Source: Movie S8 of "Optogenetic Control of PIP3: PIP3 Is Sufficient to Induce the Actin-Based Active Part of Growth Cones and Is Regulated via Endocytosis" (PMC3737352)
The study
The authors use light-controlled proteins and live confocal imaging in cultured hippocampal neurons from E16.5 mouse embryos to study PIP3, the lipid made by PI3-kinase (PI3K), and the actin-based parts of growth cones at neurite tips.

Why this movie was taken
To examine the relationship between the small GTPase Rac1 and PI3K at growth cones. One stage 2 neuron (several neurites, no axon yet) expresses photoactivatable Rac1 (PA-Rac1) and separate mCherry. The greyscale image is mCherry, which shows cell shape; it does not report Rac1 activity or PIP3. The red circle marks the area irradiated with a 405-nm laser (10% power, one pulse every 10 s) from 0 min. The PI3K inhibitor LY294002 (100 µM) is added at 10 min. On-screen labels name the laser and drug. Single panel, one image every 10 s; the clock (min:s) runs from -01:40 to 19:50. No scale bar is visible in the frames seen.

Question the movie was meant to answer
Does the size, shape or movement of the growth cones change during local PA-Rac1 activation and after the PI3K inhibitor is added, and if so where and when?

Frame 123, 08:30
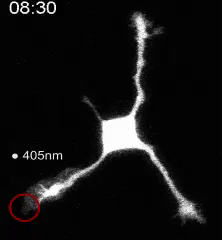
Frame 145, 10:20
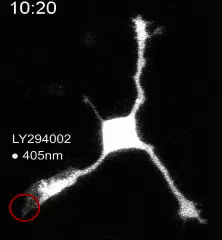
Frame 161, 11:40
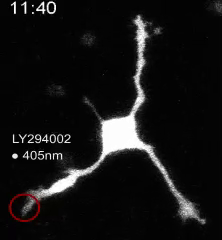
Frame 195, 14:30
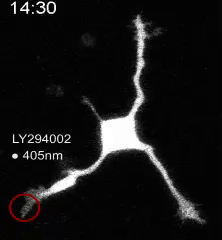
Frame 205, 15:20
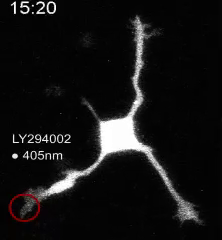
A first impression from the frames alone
Collapse is rapid and two-sided soon after LY294002, but the shape was already changing at 10:00. Seen: at 10:00, before the drug label appears, one margin is already withdrawn and curved ribs cross the front veil. At 10:20-10:30 the core is a broad, rough-edged wedge with some veil still present; by 11:10 most veil is gone, and by 11:40 the core is a smooth spindle. No broad veil returns. Known: LY294002 inhibits PI3K but has other targets at 100 µM. Inference: loss of PIP3 may have turned a normally reversible contraction into a permanent one, so the drug may block re-spreading rather than trigger the fall. Fluid disturbance, solvent or exhaustion of the response remain possible.

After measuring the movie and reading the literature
PI3K blocker collapses a light-spread nerve tip
In one neuron, when a PI3K blocker was added to a nerve-cell tip spread by light-activated Rac1, the steadily growing upper sheet turned to shrinking at once, while the lower sheet, which had already been rising and falling and was partly falling beforehand, came down and did not rise again along the shaft in the remaining 10 minutes.

The question is whether the inhibitor made this growth cone fall, or only kept it from rising after a fall that would have come anyway. The decisive tests, vehicle alone and continued PA-Rac1 light without drug, are not in the movies opened. Everything below is one cell and one addition.

Light on the tip spread a thin veil along both sides of the shaft. The upper veil grew almost without pause for ten minutes, never losing more than about 0.8 px in a minute. The lower veil rose and fell: three distal peaks (4:20, 6:10, 9:50) and two in the middle (6:20, 9:30), with falls about as steep as those after drug.

Debris marks fluid arriving between 10:00 and 10:10. By then the middle lower veil had dropped from 15.6 to 12.1 px, most of its final loss, and ribs crossed the front. The first reader was right that the shape was already changing. But the upper veil was widest at 10:00, turned immediately and lost over 6 px by 11:40, with no precedent in this cell. The distal lower veil fell well below its earlier trough. Total area dropped 22%.

So 'blocks re-spreading rather than triggers the fall' suits the middle lower margin only. No side cycle returned after 12 min. A dim fan shows ahead of the spindle late on, but the footprint there grows only about 3-7% after drift correction, so it is mainly core becoming dim. The statement that no broad veil returns therefore holds.

Evidence against drug action: with a different photoswitch and no drug, S5 lost 35% of its area at about 12-13 min of light and S6 lost 47% at about 12:40-14:40. Rapid falls thus happen spontaneously. S5 re-spread within about 1.5 min; S6 recovered partly. What marks the present case is the timing on the upper side and the lack of return. Brightness rose 11-14% in all cones at 10:20, which partly explains the brighter core but opposes an apparent area loss. The other cones did not collapse; both were about 5% smaller two minutes later, and had little veil to lose.

The collapse is the paper's own result: Fig 7 shows this cell and 13 cones returning near baseline. In PC-3 cells, PI3K inhibitors blocked new PA-Rac1 lamellipodia more than they removed existing ones. What remains as new is the difference between two margins in one cell. PI3K as cause is inferred: nothing here reports PIP3, and LY294002 at 100 µM has other targets (established knowledge).

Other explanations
1. Fall was spontaneous and the drug only blocked re-spreading (about 15%). For: lower middle onset at 9:30-9:40; ribs before drug; drug-free falls of 35% in S5 and 47% in S6. Against: upper-side turn coincides with addition and has no precedent in this cell; n=13 mean.
2. Fluid or solvent disturbance (about 10%). For: debris and brightness shift in the same 10-20 s; no vehicle control found by searching the text for DMSO or vehicle. Against: the other two cones did not collapse; their areas rise 0-4% at 10:10-10:20 with the brightening and are about 5% below 9-10 min by 12-13 min (top 732 to 698, right 545 to 521 px, threshold 30), in line with shrinkage already under way. They had little veil left, so this is a weak test. DMSO did not block PA-Rac1 protrusion in PC-3 cells.
3. Exhaustion of the light response (about 5%). Against: area was near maximum at 9:40-10:00. S6 falling at about 12:40-14:40 under light keeps it open.
4. Focus, display or drift artefact (under 3%): fluorescence rises while area falls; normaliser 0.98-1.06.
5. LY294002 off-targets at 100 µM: cannot be separated from PI3K here.

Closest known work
PMC3737352 (source, opened in parts): same cell, same collapse and loss of motility. Left over: the time course by side.
PMC4029798 (opened in parts), nearest outside paper: PA-Rac1 in PC-3 cells with LY294002, wortmannin and ZSTK474; formation of a lamellipodium was more sensitive to PI3K inhibitors than maintenance, and vehicle did not block formation. Same idea as the first reader's inference. Differs: here a standing neuronal veil withdrew within about 90 s under continuing pulses, at 100 rather than 50 µM, in one cell.
PMC4713067 (opened in parts): DRG growth-cone lamellipodia cycle with a period of about 87 s; Rac1 or Arp2/3 inhibition lengthens it. Same kind of cycling; no PI3K inhibitor in the passages read.
PMC1959241 (abstract only): loss of p110δ PI3K makes sensory growth cones more prone to collapse.

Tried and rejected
First segmentation cut off the upper veil and was broken by the red ring; its areas are discarded. Late rise in upper-side area in a check is mainly stage drift. My earlier claim that the front veil partly returns, based on dim-pixel counts, was withdrawn: drift-corrected footprint barely grows. My earlier by-eye statement that drug-free cones simply stay spread was replaced: S5 and S6 show large falls without drug. S4 area trace failed. That the whole collapse preceded the drug was rejected; only the lower middle margin did.

